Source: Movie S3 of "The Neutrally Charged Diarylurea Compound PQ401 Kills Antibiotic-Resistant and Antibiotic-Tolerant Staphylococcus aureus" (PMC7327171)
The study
The authors examine the diarylurea compound PQ401 as a possible antibacterial agent and ask how it interacts with lipid membranes. Besides bacteria, they use giant unilamellar vesicles (GUVs): cell-free artificial spheres bounded by a single lipid bilayer, large enough to watch by light microscopy.

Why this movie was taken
It is part of a set comparing GUVs of two lipid compositions, one imitating bacterial and one imitating mammalian membranes, with compound or with solvent (DMSO) alone. Here the vesicle is the mammalian-type mixture, POPC/cholesterol (7:3), and receives 4 µg/ml PQ401, added at t = 0 s. The bilayer carries 0.05% of a rhodamine-labelled lipid (18:1 Liss Rhod PE), so the grey-scale signal reports where membrane lipid is. Vesicles were filled with sucrose solution, placed in a glucose-containing solution and left to settle on the well bottom. Single panel, fluorescence microscope, 63× objective; printed clock runs from 0 to 300 s; scale bar 10 µm.

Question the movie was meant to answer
What, if anything, happens to the shape and integrity of a mammalian-type lipid bilayer after PQ401 is added?

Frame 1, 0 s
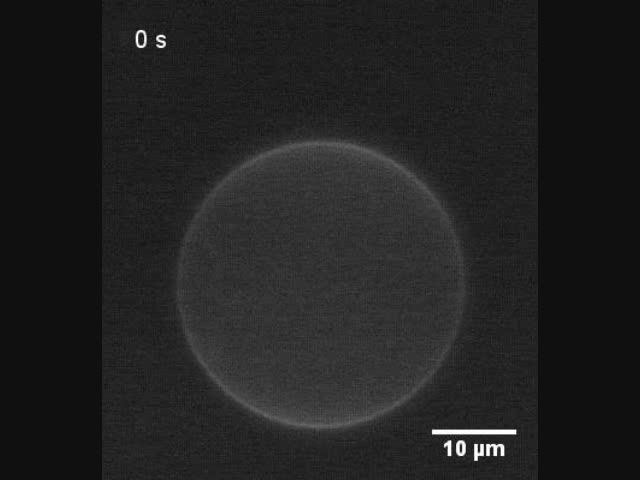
This vesicle is a single closed bilayer of POPC and cholesterol with no proteins, cytoskeleton or metabolism, so any response to PQ401 must come from the lipids and the water and solutes on either side. The lipids diffuse freely within each leaflet, while cholesterol packs between the POPC chains, making the membrane thicker, stiffer and generally harder for small amphiphiles to enter. Sucrose inside and glucose outside both cross the bilayer very slowly, and the denser sucrose holds the vesicle on the well bottom. If PQ401 inserted, it could expand one leaflet and cause buds or tubes, gather lipid into aggregates, or open pores and collapse the sphere. The experiment asks whether any of this happens in a mammalian-type membrane at 4 µg/ml.

At the moment of addition the vesicle is intact: the rhodamine lipid traces an unbroken, smooth circle about 34 µm across, with no buds, tubules or bright lipid clumps. That roundness suggests a membrane with little slack area, probably under mild tension. The rim is somewhat brighter at two opposite arcs, probably from dye orientation relative to the light rather than lipid domains, and the faint inner haze is probably out-of-focus membrane, not dye in the lumen. This is the baseline for judging the compound.

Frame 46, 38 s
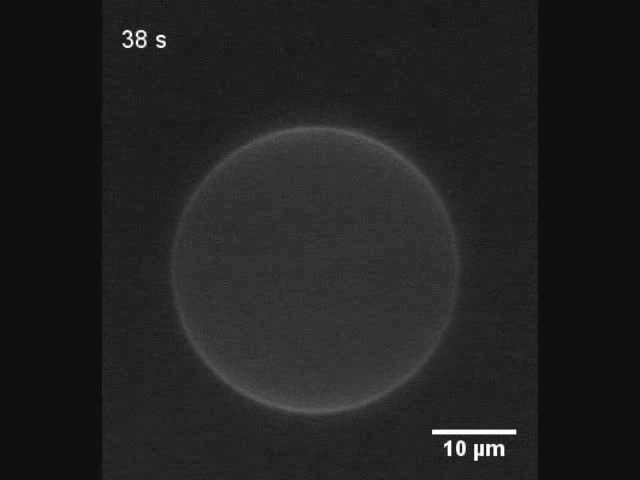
The bilayer has not visibly responded in the first 38 s after PQ401 was added. The rhodamine lipid still forms one continuous, smooth ring about 34 µm across, with no bud, tubule, lipid clump or gap. If much compound had entered the outer leaflet, that leaflet would tend to expand. With the enclosed volume nearly fixed, the extra area should appear as undulations or outward buds, and neither is seen. The steady diameter also argues against marked swelling, shrinkage or lipid loss.

The vesicle does shift about 2 µm, keeping its shape. A vesicle of the same lipids given only DMSO drifts in the same direction at a similar pace, so this is not an action of PQ401 on the membrane. Residual flow over a loosely held vesicle, or a drifting stage, would explain it.

This does not prove that PQ401 stays out: some may sit in the bilayer without deforming it, small pores could leak sugar unseen, and mixing may delay its arrival.

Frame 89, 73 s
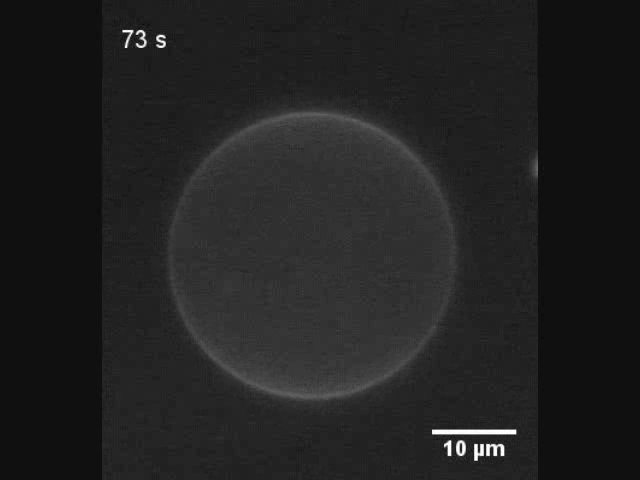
The mammalian-type bilayer still shows no visible response to PQ401 at 73 s. The rhodamine lipid remains a smooth, closed ring about 34 µm across, without buds, tubules, clumps or gaps, so the membrane has neither gained visible slack nor lost a detectable amount of lipid. The longer exposure makes slow arrival of the compound a weaker explanation, though mixing in the well was not measured. Tight POPC–cholesterol packing may limit insertion. Alternatively, some PQ401 may enter but spread between both leaflets, leaving little area mismatch to bend the membrane. Small leaks remain untested, because no dye reports on the lumen.

The vesicle drifts steadily by almost 2 µm without deforming, as expected for passive transport by residual flow or for stage drift. A small lipid-labelled body appears at the edge of the field near 65 s, about 11 µm from the vesicle, and by 73 s has edged slightly less than 1 µm against the vesicle's drift. It is probably a neighbouring vesicle or lipid aggregate that wandered in, since no lipid is seen leaving this membrane.

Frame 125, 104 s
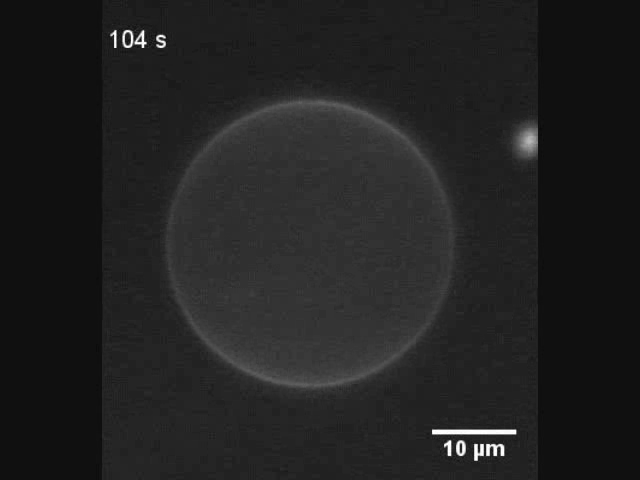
The POPC–cholesterol bilayer remains intact and unremodelled at 104 s. The rhodamine lipid still traces one smooth ring about 34 µm across, with no buds, tubules, gaps or bright clumps. Any PQ401 that has entered has not created visible excess area or pulled lipid into aggregates, so continued stability fits poor insertion or entry balanced between leaflets. Small, shape-preserving leaks remain possible.

The separate lipid body comes further into view, about 10 µm from the membrane and with no tether visible. It is brighter than the single bilayer, so it is probably a compact aggregate or a small multilamellar vesicle, now more fully in the field. It moves about 3 µm in roughly the same direction while the large vesicle moves only about 1.4 µm. Stage drift alone therefore cannot explain the motion; residual flow probably carries the smaller body faster, perhaps because it lies higher above the well bottom.

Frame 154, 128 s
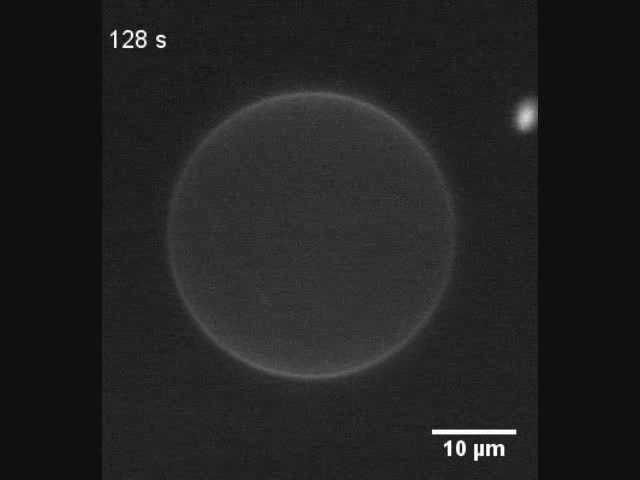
The POPC–cholesterol bilayer still holds its form just over two minutes after PQ401 was added. The rhodamine lipid remains a smooth, closed ring about 34 µm across, with no bud, tubule, gap or lipid clump, so the membrane has not visibly gained area, lost lipid or ruptured. The case for weak net perturbation strengthens, but a symmetric uptake or a slow sugar leak would look the same. The vesicle drifts about 1 µm in 24 s, the same pace as in the previous interval, so whatever carries it has not faded.

The separate lipid body moves about 3 µm, jittering sideways, and sharpens from a diffuse spot into a brighter oval whose long axis tilts to and fro by some 10–15°. It has probably moved into the focal plane and is rocking or tumbling, which suggests an irregular aggregate or a few small vesicles stuck together rather than a single sphere. Its brightening therefore need not mean that it gained lipid, and it remains unconnected to the large vesicle.

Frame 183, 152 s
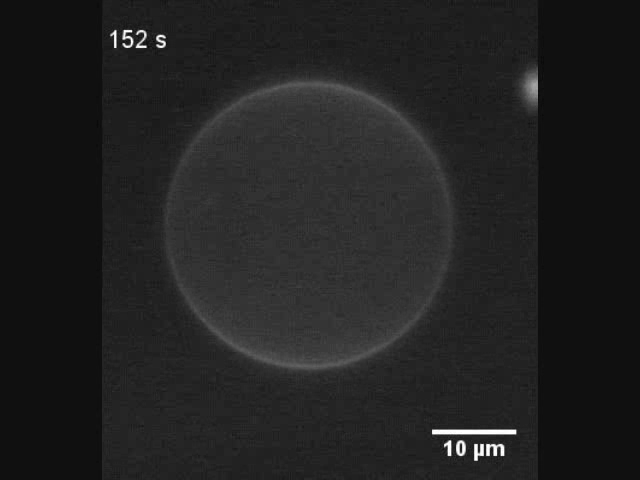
The POPC–cholesterol bilayer remains closed and unremodelled two and a half minutes after PQ401 was added. The rhodamine lipid still forms a smooth ring about 34 µm across, with no buds, tubules, clumps or gaps, so the membrane shows neither slow lipid loss nor a gradual build-up of slack area. The vesicle also stays near the focal plane, giving no sign that it has lifted off the well bottom. That argues only weakly against extensive exchange of its dense sucrose for glucose, and small leaks remain possible.

The vesicle drifts just over 1 µm in 24 s, close to its earlier pace. The separate lipid body covers about 3 µm but unevenly: it slips sideways until the field edge cuts it, advances less than 1 µm between about 132 and 148 s, then moves on. Such halting motion is more like Brownian wandering on top of drift than smooth carriage by flow. Because part of it lies outside the field, its dimmer look says little about its lipid, and it has not visibly touched or exchanged lipid with the vesicle.

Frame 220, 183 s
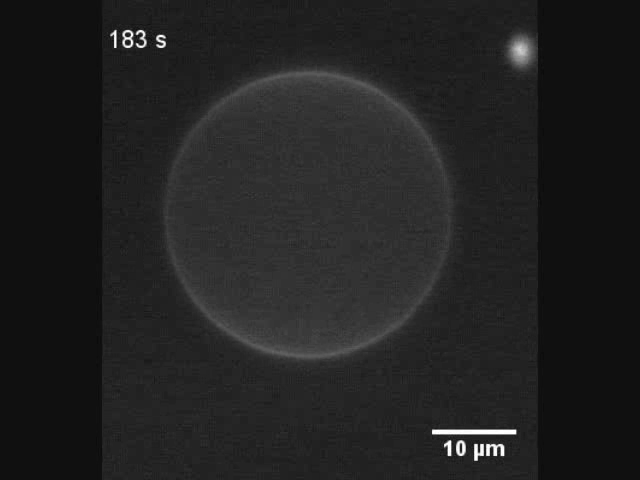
The POPC–cholesterol bilayer is still intact three minutes after PQ401 was added. The rhodamine lipid forms a smooth, closed ring about 34 µm across, with no bud, tubule, clump or gap. A membrane accumulating compound slowly in one leaflet should by now be increasingly likely to undulate or bud, so the unchanged outline favours little net insertion. Uptake shared between the leaflets could also keep the sphere smooth. Cholesterol flipping between leaflets might relieve a small mismatch too, but its speed is disputed: simulations give milliseconds or less, whereas neutron scattering gives tens to hundreds of minutes, too slow to help here (PMC5711489). Shape alone cannot separate these possibilities.

The vesicle drifts about 1.2 µm without deforming, so weak transport continues at a similar pace. The separate lipid body travels about 4.5 µm in the same general direction, wavers sideways back into the field and is bright and compact again, so it lies near the focal plane. Its outline alternates between elongated and rounder, which fits tumbling, although the field edge cuts it in some frames. It comes no closer to the vesicle.

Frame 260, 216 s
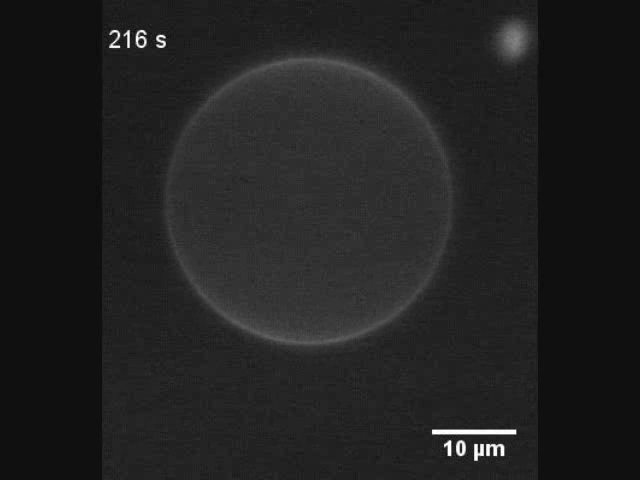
The POPC–cholesterol bilayer remains closed and unremodelled more than three and a half minutes after PQ401 was added. The rhodamine lipid still outlines a smooth ring about 34 µm across, with no bud, tubule, clump or gap. The rim signal has fallen by at most a few per cent overall, which slow bleaching would explain, so there is no sign of substantial lipid loss or build-up of slack area. This extends the case for little net disturbance without separating exclusion of the compound from balanced uptake or a slow sugar leak.

The vesicle drifts steadily by about 1.6 µm, whereas the separate lipid body moves just over 1 µm in the first 6 s and then mostly wavers in place. It also blurs and partly sharpens again, so it is probably shifting in depth, perhaps into slower fluid or briefly against the glass. This weakens my earlier view that flow simply carries it faster than the vesicle. Its near edge ends about 11 µm from the membrane, some 3 µm closer than its farthest point near 188 s, with no visible lipid bridge.

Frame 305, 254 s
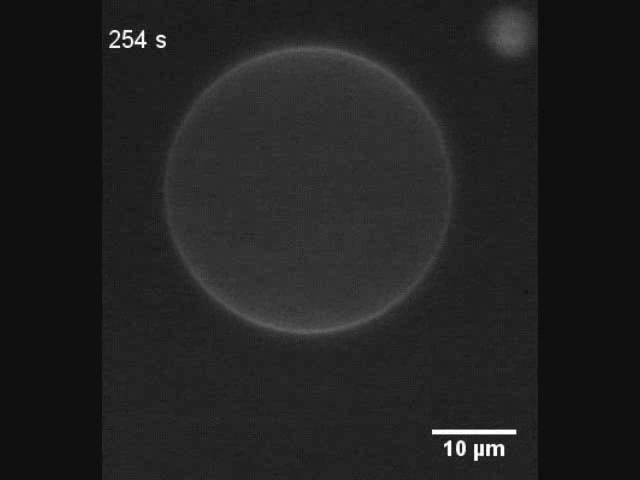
The POPC–cholesterol bilayer remains closed and unremodelled more than four minutes after PQ401 was added. The rhodamine lipid still traces a smooth ring about 34 µm across, with no bud, tubule, clump or gap, so neither slack area nor marked lipid loss is building up late in the exposure. This again fits little net disturbance, whether PQ401 is largely excluded or shared evenly between leaflets, and slow sugar leakage remains untested.

The vesicle drifts about 1.3 µm, roughly a quarter slower than before, and keeps its shape. The separate lipid body is fairly compact until about 229 s, then spreads into a wider, dimmer disc while the vesicle's rim stays equally sharp. Its total rhodamine signal stays the same to within about 10% as it spreads, so the body has moved out of the focal plane by itself and PQ401 is not visibly dissolving it. It wanders by about 2.5 µm and returns, ending only about 1 µm from where it began, which further weakens the idea that flow consistently carries it faster than the vesicle.

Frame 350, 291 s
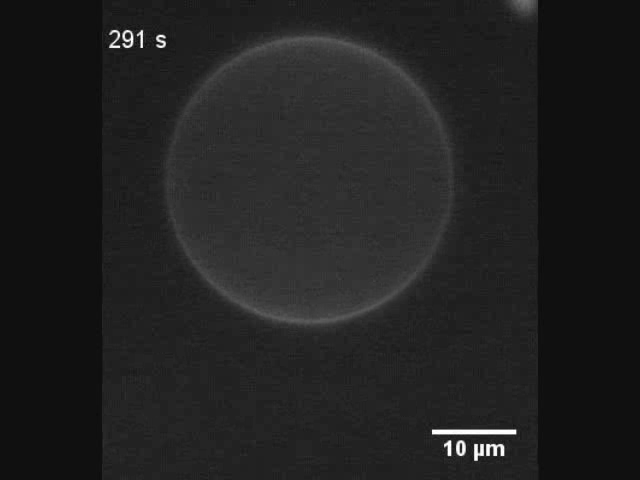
The POPC–cholesterol bilayer ends nearly five minutes with PQ401 as it began: the rhodamine lipid traces a smooth, closed ring still about 34 µm across, with no bud, tubule, clump or gap. At 4 µg/ml the compound therefore causes no visible remodelling or rupture of this vesicle within this time. Cholesterol-tightened packing that limits insertion is one possible reason, but a smooth ring does not show exclusion: another small amphiphile, ibuprofen, inserts into POPC–cholesterol bilayers without making them leakier (PMC7650631). Balanced uptake by both leaflets would look the same, and small sugar leaks remain untested. Whether the resistance depends on lipid composition needs the matching bacterial-type vesicles, and one vesicle cannot show how general it is.

The vesicle drifts another 1.2 µm or so without deforming. The separate lipid body stays a dim disc until about 260 s, returns to a compact bright spot by 266 s, then mostly leaves the field after about 283 s. This recovery supports the view that its dimming was a shift in depth, not dissolution by PQ401.

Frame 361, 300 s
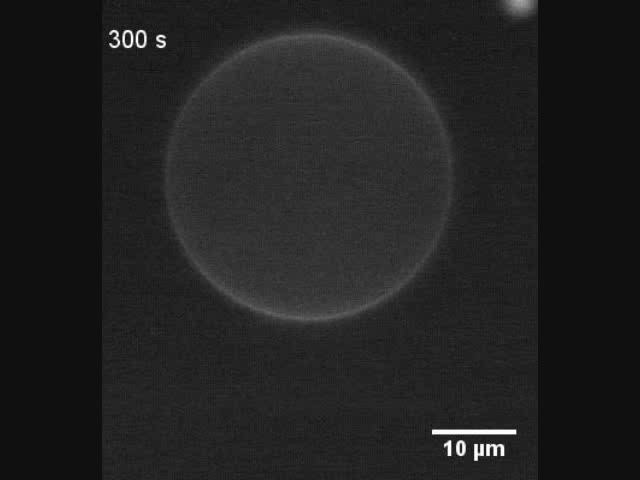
The POPC–cholesterol bilayer completes its five minutes with PQ401 without visible remodelling or rupture. In these last 9 s the rhodamine lipid still traces a smooth, closed ring about 34 µm across, with no bud, tubule, clump or gap, and the vesicle drifts only about 0.3 µm. The membrane has therefore kept its shape and projected size throughout, which answers the question for this vesicle at 4 µg/ml. It does not show whether PQ401 was excluded or taken up evenly by both leaflets, nor does it rule out small leaks of sugar.

The separate lipid body edges slightly back into view as a compact, bright spot, its near edge roughly 13–14 µm from the membrane and with no visible bridge to it. Its small sideways shift does not follow the vesicle's drift, so Brownian motion or local flow probably moves it. Its persistence also gives no sign that PQ401 is dissolving it.

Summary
This vesicle is a cell-free POPC–cholesterol bilayer around a sucrose solution, so its shape depends only on lipid area, enclosed volume and tension. PQ401 entering one leaflet unevenly should create area mismatch and drive buds, tubules or aggregates; severe disruption should open or collapse the sphere. None of these appeared. From 0 s through 104, 152 and 254 s to 300 s, the rhodamine lipid traced a smooth, closed ring 33.6 µm across, constant to within about 0.1 µm. The rim signal fell only slightly, as bleaching would do. Cholesterol-tightened packing may limit insertion, but balanced or harmless uptake would look similar: ibuprofen inserts into POPC–cholesterol bilayers without making them leakier (PMC7650631).

The vesicle drifted about 13 µm without deforming, at 40–50 nm/s until about 216 s and then about 35 nm/s. A DMSO-treated vesicle of the same lipids drifted about 11 µm in the same direction, so the motion is not a response to PQ401; residual flow or stage drift are likely causes. A separate lipid body entered near 65 s, moved independently and repeatedly changed in sharpness, probably by tumbling and shifting in depth. It never visibly touched the vesicle.

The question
No visible change in shape or gross integrity followed addition of 4 µg/ml PQ401. The movie answers clearly for this vesicle over five minutes: the 0 and 300 s frames match in outline and diameter, and 104, 152 and 254 s show no transient remodelling. Companion movies agree: the DMSO vesicle and one given 10 µg/ml PQ401 also stay round. By contrast, a bacterial-type DOPC/DOPG vesicle at 4 µg/ml gathers bright lipid clumps from about 35–40 s and loses its clear ring by about 100 s, while its DMSO control keeps its ring. This supports dependence on lipid composition, one vesicle per condition. It does not single out cholesterol, because the two mixtures also differ in charge and chain unsaturation. The answer is only partial for integrity, because no lumen dye reports small leaks, and a ring in one focal plane could miss small buds above or below it. It does not show whether PQ401 bound.

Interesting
1. The rim stays brighter at the same two opposite arcs while the vesicle drifts, and the arcs have the same orientation in the separate DMSO and 10 µg/ml vesicles of this mixture. That points to dye orientation relative to polarised light or another optical cause, because lipid domains would lie at random and diffuse or rotate. I am fairly confident. Rotating the polarisation, or adding a domain-sensitive dye, would test it.

2. The vesicle's outline departs from a circle by less than 0.1 µm, no more than in the DMSO vesicle, suggesting a taut bilayer. Tension could hide modest area gain, so the lack of buds may partly reflect low starting slack. My confidence is low to moderate. Deflating vesicles osmotically before PQ401, or measuring area by micropipette aspiration, would test this; a lumen dye would reveal leaks.

3. Between 104 and 300 s the separate lipid body travels roughly 16 µm net while the vesicle travels about 8 µm. Stage drift alone therefore cannot explain both; uneven flow at different heights and Brownian motion probably contribute. Its total signal held steady when it dimmed after about 230 s, so focus, not dissolution, explains that change. I am confident that they move independently, less so about the cause. Tracer beads, a surface-fixed marker and z-stacks, with and without PQ401, would separate these causes.

